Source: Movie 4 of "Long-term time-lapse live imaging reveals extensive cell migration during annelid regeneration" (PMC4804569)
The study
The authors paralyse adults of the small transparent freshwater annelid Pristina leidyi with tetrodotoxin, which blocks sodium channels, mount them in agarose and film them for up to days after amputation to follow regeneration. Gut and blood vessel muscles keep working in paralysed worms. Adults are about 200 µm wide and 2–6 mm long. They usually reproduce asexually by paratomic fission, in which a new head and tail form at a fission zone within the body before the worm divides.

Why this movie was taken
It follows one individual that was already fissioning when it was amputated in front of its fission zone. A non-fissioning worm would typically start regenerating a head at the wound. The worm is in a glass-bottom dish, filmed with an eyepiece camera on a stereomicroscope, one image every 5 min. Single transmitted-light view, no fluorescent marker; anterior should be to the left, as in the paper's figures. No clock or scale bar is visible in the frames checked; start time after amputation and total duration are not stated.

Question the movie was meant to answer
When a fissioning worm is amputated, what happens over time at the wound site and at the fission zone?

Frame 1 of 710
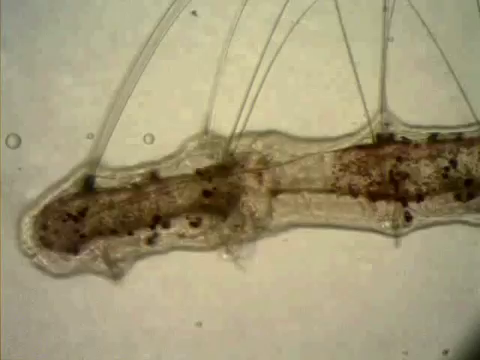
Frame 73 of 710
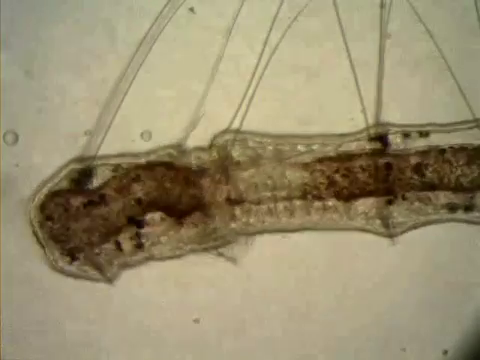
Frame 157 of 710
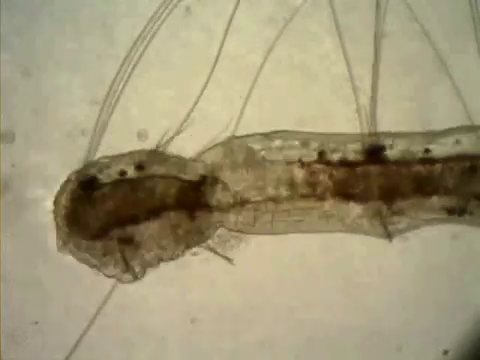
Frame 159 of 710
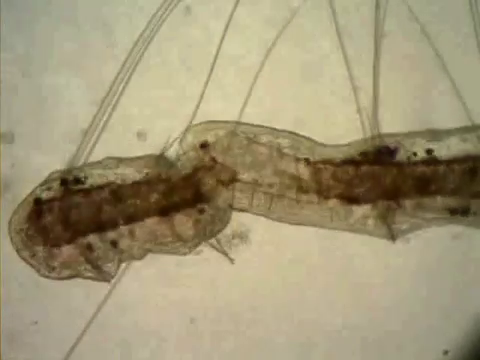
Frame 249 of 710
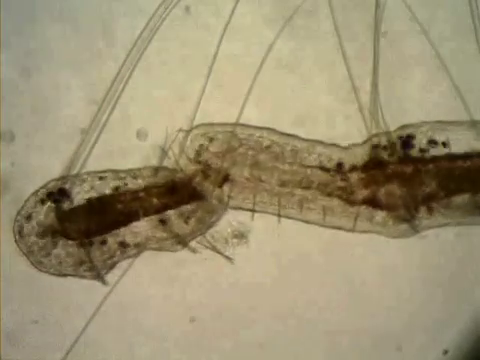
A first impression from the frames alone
The two halves of one fission zone have different fates: the head half develops, the tail half visibly does not. Seen: the rear side builds a head lobe, six sets of ventral chaetae and a proboscis. The stump's rear holds some thick pale granular tissue ventral to the gut (about frames 122-263), but it never becomes an obvious tail and the stump's rear is simply rounded by about frame 321. Established: paratomic fission normally makes a tail for the front zooid and a head for the rear one. Inference: amputation may starve or arrest only the tail half, so this would be more than a contest between wound and fission zone. The pale tissue could be an aborted tail rudiment.

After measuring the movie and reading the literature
New head forms; front stump grows no tail
In one dividing worm cut in front of its division zone, the back half grew a complete new head, while the short front piece kept only a small tail-side bud that never visibly lengthened or formed segments, then shrank and fell apart.

Untested first: this is one worm in the only movie with a fission zone. There is no uncut or unfed fissioning control and no label for dividing cells, so the cause is open.

Paratomic fission normally builds two ends in one zone, a tail for the front zooid and a head for the rear one. The first reader saw that only the head becomes obvious here. That holds in 1 of 1 worms.

The head half completes. All six new ventral chaetal bundles appear, front to rear, by frame 263, matching the six head segments described for the genus, and a proboscis follows. The notch-to-first-old-chaeta span goes from about 133 px at frame 31 to 222 at 321, though it was flat from 81 to 191.

On the tail side, a pale bud lies behind the stump's last chaetae from frame 21 and gains a rounded free face by 149. By hand it measures 57 px on average at 149-247 (SD 3, n=10 frames) and 24 px at 311-335 (n=4). Late values are weak because old chaetae stay stuck in the agarose. No new chaetae or clear segments appear behind the last bundle.

That amputation arrests the tail half in particular is only partly supported. For it: published P. longiseta fission makes front-zooid trunk segments while head chaetal sacs form, and late in the movie the bud shrank proportionally more than the stump's gut. Against it: the wound end makes no head, the gut shortens by about a third from 217 to 313 (then partly rebounds), and the stump ends as a ball and debris. Starved naidids are reported to stop growing. In Movie 2, one paralysed worm regenerating a tail shows post-chaetal lengths of about 82, 93, 103 and 90 px over 60 hours and no clear new chaetal bundle. An inconspicuous tail is therefore not abnormal by itself, although that tail did not regress.

My reading is that a small bud formed, took part in separation, did not expand, and regressed with a failing stump of about two segments. This is inference. Tail-specific arrest remains possible.

The source paper reports accelerated head development and failed regeneration; the passages I read omit the tail side and the stump's end. Figs 1-3 do not show this experiment. The 2013 study it builds on was not available to me and may already contain the outcome. EdU and nerve staining of stumps of different lengths, with uncut unfed fissioning worms, would decide.

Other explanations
1. Tail half specifically starved or arrested while the stump is otherwise viable (first reader; about 12%). For: no tail segments, late disproportionate loss of post-chaetal length. Against: the wound end fails too, and the whole stump shrinks and dies. Not tested: no uncut, unfed or labelled control.
2. Normal young tail for this assay (about 15%). For: Movie 2 tail also stays short without clear chaetae; stable bud to frame 247; clean furrow. Against: published P. longiseta sequence and the later regression.
3. Tissue or resources passed from stump to rear zooid (about 5%). For: stump shrinks while head grows, and the gut looks connected to about frame 485. Against: no transfer measured; contraction and degeneration look the same.
4. Tail hidden by focus, rotation or the overlapping head (about 3%). For: one focal plane, blur at 111-145. Against: rear edge resolved from 147 to 335.

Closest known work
Nearest opened: PMC4804569 (source, passages read): same movie; reports the head half and the failed wound. Left as new: the description that the tail side stays a small bud and regresses with the stump, in 1 worm.
PMC10443295 (opened): uncut P. longiseta; tail side makes pygidium, growth zone and some trunk segments while head chaetal sacs form. Other species, no amputation.
PMC12730286 (opened): uncut Nais communis; both ends develop before separation; starved worms stop growing.
PMC10379933 (opened): six head segments in Pristina; the front part of the zone makes the tail. Not amputated.
PMC5051023 (opened): P. leidyi fission background; cites Zattara and Bely 2013 (Investment choices).
PMC11014941 (opened): P. leidyi cell atlas; passages read do not cover cut stumps.
Zattara and Bely 2013 may already describe this outcome. It did not come up in my PMC search and was not read.

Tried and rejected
Automatic segmentation and convex-hull notch detector: outline caught chaetae and debris, notch jumped after about frame 280; only gut extent and area kept, as rough values. Rise of the bud from 45 to 57 px between 21-95 and 149-247 not claimed as growth: it straddles the refocus and the opening furrow, and the early values themselves fell from 57 to 36. Short dorsal hairs near (165,140) from frame 151 and a thin internal chaeta near x 180 considered as tail chaetae: they lie at or in front of the last old stump bundle. Hours not used for Movie 4: Movie 2 stamps 10 frames per hour although its legend says 5 min.

